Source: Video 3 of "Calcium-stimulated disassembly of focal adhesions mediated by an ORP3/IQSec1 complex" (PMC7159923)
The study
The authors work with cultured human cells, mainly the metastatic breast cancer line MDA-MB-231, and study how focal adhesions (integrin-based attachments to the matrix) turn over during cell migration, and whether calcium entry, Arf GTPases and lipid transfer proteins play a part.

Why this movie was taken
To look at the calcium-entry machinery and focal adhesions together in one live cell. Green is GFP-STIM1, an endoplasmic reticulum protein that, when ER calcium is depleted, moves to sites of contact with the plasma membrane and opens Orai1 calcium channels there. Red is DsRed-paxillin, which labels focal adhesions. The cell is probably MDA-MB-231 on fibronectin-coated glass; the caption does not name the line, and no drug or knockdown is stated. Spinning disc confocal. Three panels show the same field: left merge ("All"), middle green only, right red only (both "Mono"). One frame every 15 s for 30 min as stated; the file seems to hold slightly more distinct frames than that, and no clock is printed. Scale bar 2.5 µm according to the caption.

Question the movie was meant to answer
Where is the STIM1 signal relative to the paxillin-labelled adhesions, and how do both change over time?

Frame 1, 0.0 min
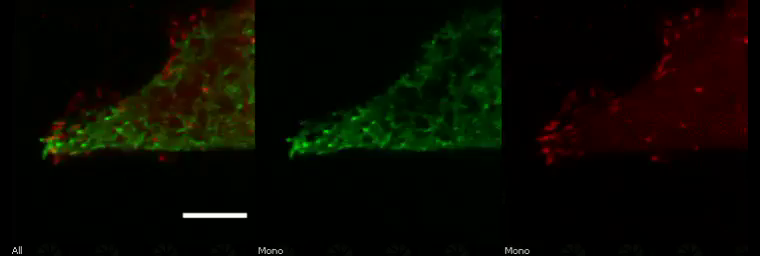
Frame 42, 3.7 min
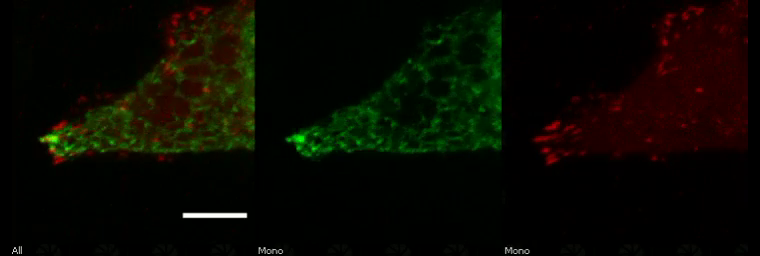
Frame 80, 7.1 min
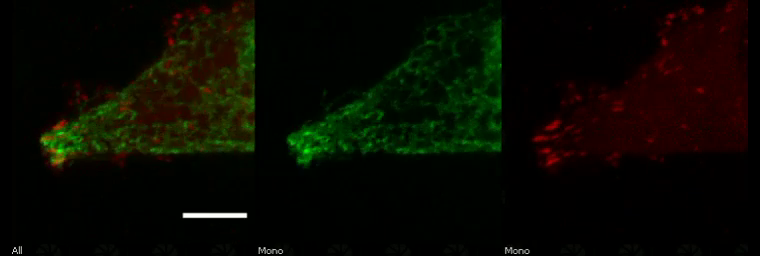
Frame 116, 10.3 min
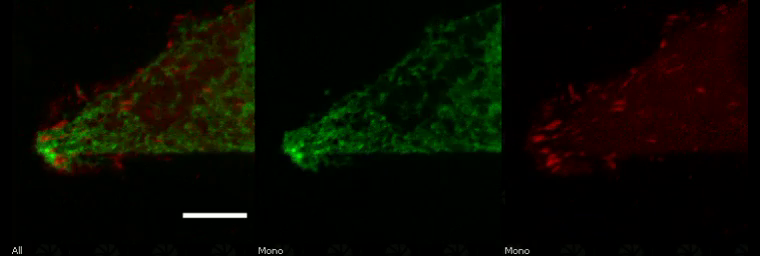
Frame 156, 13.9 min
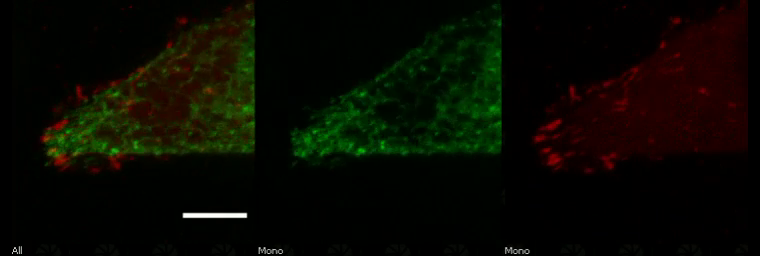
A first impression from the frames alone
ER leaves the tip plaques about 10 min before they fail: overlap goes with growth, separation comes before loss. Frames: STIM1 lies over and between the tip plaques for about the first 12 min, while they gain or hold paxillin. It then breaks into fingers and settles into a rim behind them. The plaques slide, lose about half their signal by 19 min, and fail near 23.4 and 25.2 min with little STIM1 on them. This order is the reverse of what a simple 'STIM1 arrives, adhesion disassembles' model predicts. Established: ER reaching into the periphery has been linked to adhesion growth in other work. Inference: ER contact may support tip adhesions and its loss may mark or permit their weakening. Alternatively, contractility withdraws the ER and overloads the plaques independently.

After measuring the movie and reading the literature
ER label leaves tip adhesions before they slide
In one cell, during one retraction, an ER protein withdrew from four attachment points at the tip 2 to 5 minutes before they slid and 3.5 to 13 minutes before their signal halved, but nothing here shows that losing the ER weakened them.

What cannot be shown comes first: this is one tip of one cell, with no general ER marker, no calcium or force readout, no perturbation and no second movie that pairs an ER label with adhesions. Cause is untested.

A migrating cell must release its old attachments. The source paper proposes that STIM1, an ER protein, opens calcium channels beside adhesions and so promotes their disassembly. The first reader saw STIM1 leave the tip adhesions before they failed.

That order is seen in 4 of 4 tip plaques. STIM1 fell to half at 11.5-15.1 min, sliding began at 15.6-17.0 min, and paxillin fell to half at 17.5-25.8 min. It holds at three ER thresholds, and STIM1 in the cell body stayed steady. The tip thins, but its diffuse red falls only about 20%. The lag ranges from 3.5 to 12.7 min. The two shorter lags are less certain, because tracking of the middle plaques ended as they thinned and moved.

The proposed meaning, that overlap supports the adhesions and separation lets them fail, is not supported, though it is not excluded. For it: within the four plaques STIM1 correlates positively with later paxillin change, the lower plaque grew under STIM1, and the two middle plaques peaked while STIM1 was high. Against it: the upper plaque rose by 18-34% as STIM1 left and the lower one held; adhesions outside the ER grew several-fold; and over 66 tracks STIM1 did not predict paxillin change. Of 33 covered tracks that ended, most still had STIM1 near its average, but 10 ended at or below 0.70 of it. The four plaques share one retraction, so 4 of 4 is one event.

Nor does the order contradict the paper's model: STIM1 could act while present and then leave. The nearest paper that I opened finds ER-plasma membrane contacts arriving within about 10 min before disassembly and staying about 6 min on average. The source paper reports STIM1 puncta near trailing-edge adhesions, but in the passages and figures opened I found no timing and no STIM1-paxillin panel.

My reading, by inference, is that a protruding tip turned to retraction: the ER was drawn back, the loaded adhesions slid, and they faded one by one. What is left as new is small: once, STIM1-bearing ER left adhesions that were still stationary, 1.9-4.7 min before they slid. The deciding test is a general ER marker, STIM1, paxillin and a membrane calcium sensor in many retracting tips, timing ER withdrawal against sliding, with and without myosin inhibition.

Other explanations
1. STIM1 acts while present, then leaves (delayed action of the source paper's pathway), about 15%. For: STIM1 covers all four plaques before any fails; STIM1 knockdown enlarges adhesions (Fig. 2H); published ER-PM contacts usually arrive before disassembly and stay about 6 min. The two plaques with most STIM1 (M1, M2) halve first, but their end times are uncertain. Against: no calcium readout; U and L halve more than 11 min after STIM1 does; STIM1 peaks are not aligned (M2 near 1-2 and 10 min, M1 near 4 min, U and L near 8 min).

2. ER contact supports the adhesions and its loss permits failure (first reader), about 12%. For: order in 4 of 4; positive within-plaque correlations (U 0.26-0.37, L 0.67-0.68, M1 0.32-0.44, M2 0.15-0.50; smoothed, overlapping samples); L grew under STIM1. Against: U rose as STIM1 left; uncovered adhesions grew; the least covered plaque halved last; no relation over 66 tracks. Not excluded.

3. STIM1 redistributes within an ER that stays, about 5%. No general ER marker, so untested; the visible mesh recedes.

4. Thinning or focus change as the full cause, about 3%. Diffuse red at the tip falls about 20%, STIM1 on the plaques by more than half.

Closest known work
PMC10917420 (opened, passages read; VAPA, eLife 2024) is the nearest. Same: time course of an ER-PM contact label (GFP-MAPPER) and an adhesion label (vinculin) in single adhesions. For 71.4% of adhesions the first contact appears after assembly and before disassembly, preferentially in the last 10 min, and stays about 6 min on average (n = 21, 7 cells). Almost no peripheral adhesions have contacts. Differs: TIRF, a contact probe, Caco-2 leader-cell front; departure before sliding at a retracting tip is not described in the passages read. Left as new: only that departure, once.

PMC7159923 (source, passages read): STIM1 puncta near trailing-edge adhesions; no timing found.

PMC12527913 (opened, passages read): ER form at edges depends on protrusive and contractile forces and affects adhesion orientation; no lag to adhesion loss in the passages read.

PMC8745645 (opened, passages read): STIM1 variants and adhesions in fixed U2OS cells; no STIM1-adhesion time course seen.

PMC11236710 (opened for search terms; abstract): ER-PM contacts denser at the back; adhesion and retraction hits were only in the references.

PMC8732269 (abstract start only; not opened): ER distribution. The kinectin link to adhesion growth is a recalled lead, not read.

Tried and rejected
- Automatic tracking alone lost U at 15.9 min and L at 18.8 min as they slid; replaced for these two by waypoints with local refinement. M1 and M2 were not re-tracked past their automatic ends. A first run with wrong coordinates failed.
- ER-front position at a low threshold was swamped by background; cover and distance at three thresholds were used instead.
- 'Overlap goes with growth' as a general rule in this cell: not found over 66 tracks, although the 4 tip plaques alone lean that way.
- 'Most STIM1 fails first': kept only as a weak remark, since M1 and M2 end times may include tracking loss.
- Video 4 as a replicate: rejected, as ORP3 is a partly cytosolic lipid-transfer protein. Video 5 has no adhesion label and gets thapsigargin.
- Distances in micrometres: not given. The 63 px bar at the stated 2.5 µm gives 40 nm per pixel and adhesions under 1 µm long; a 10 µm bar would fit better (inference).

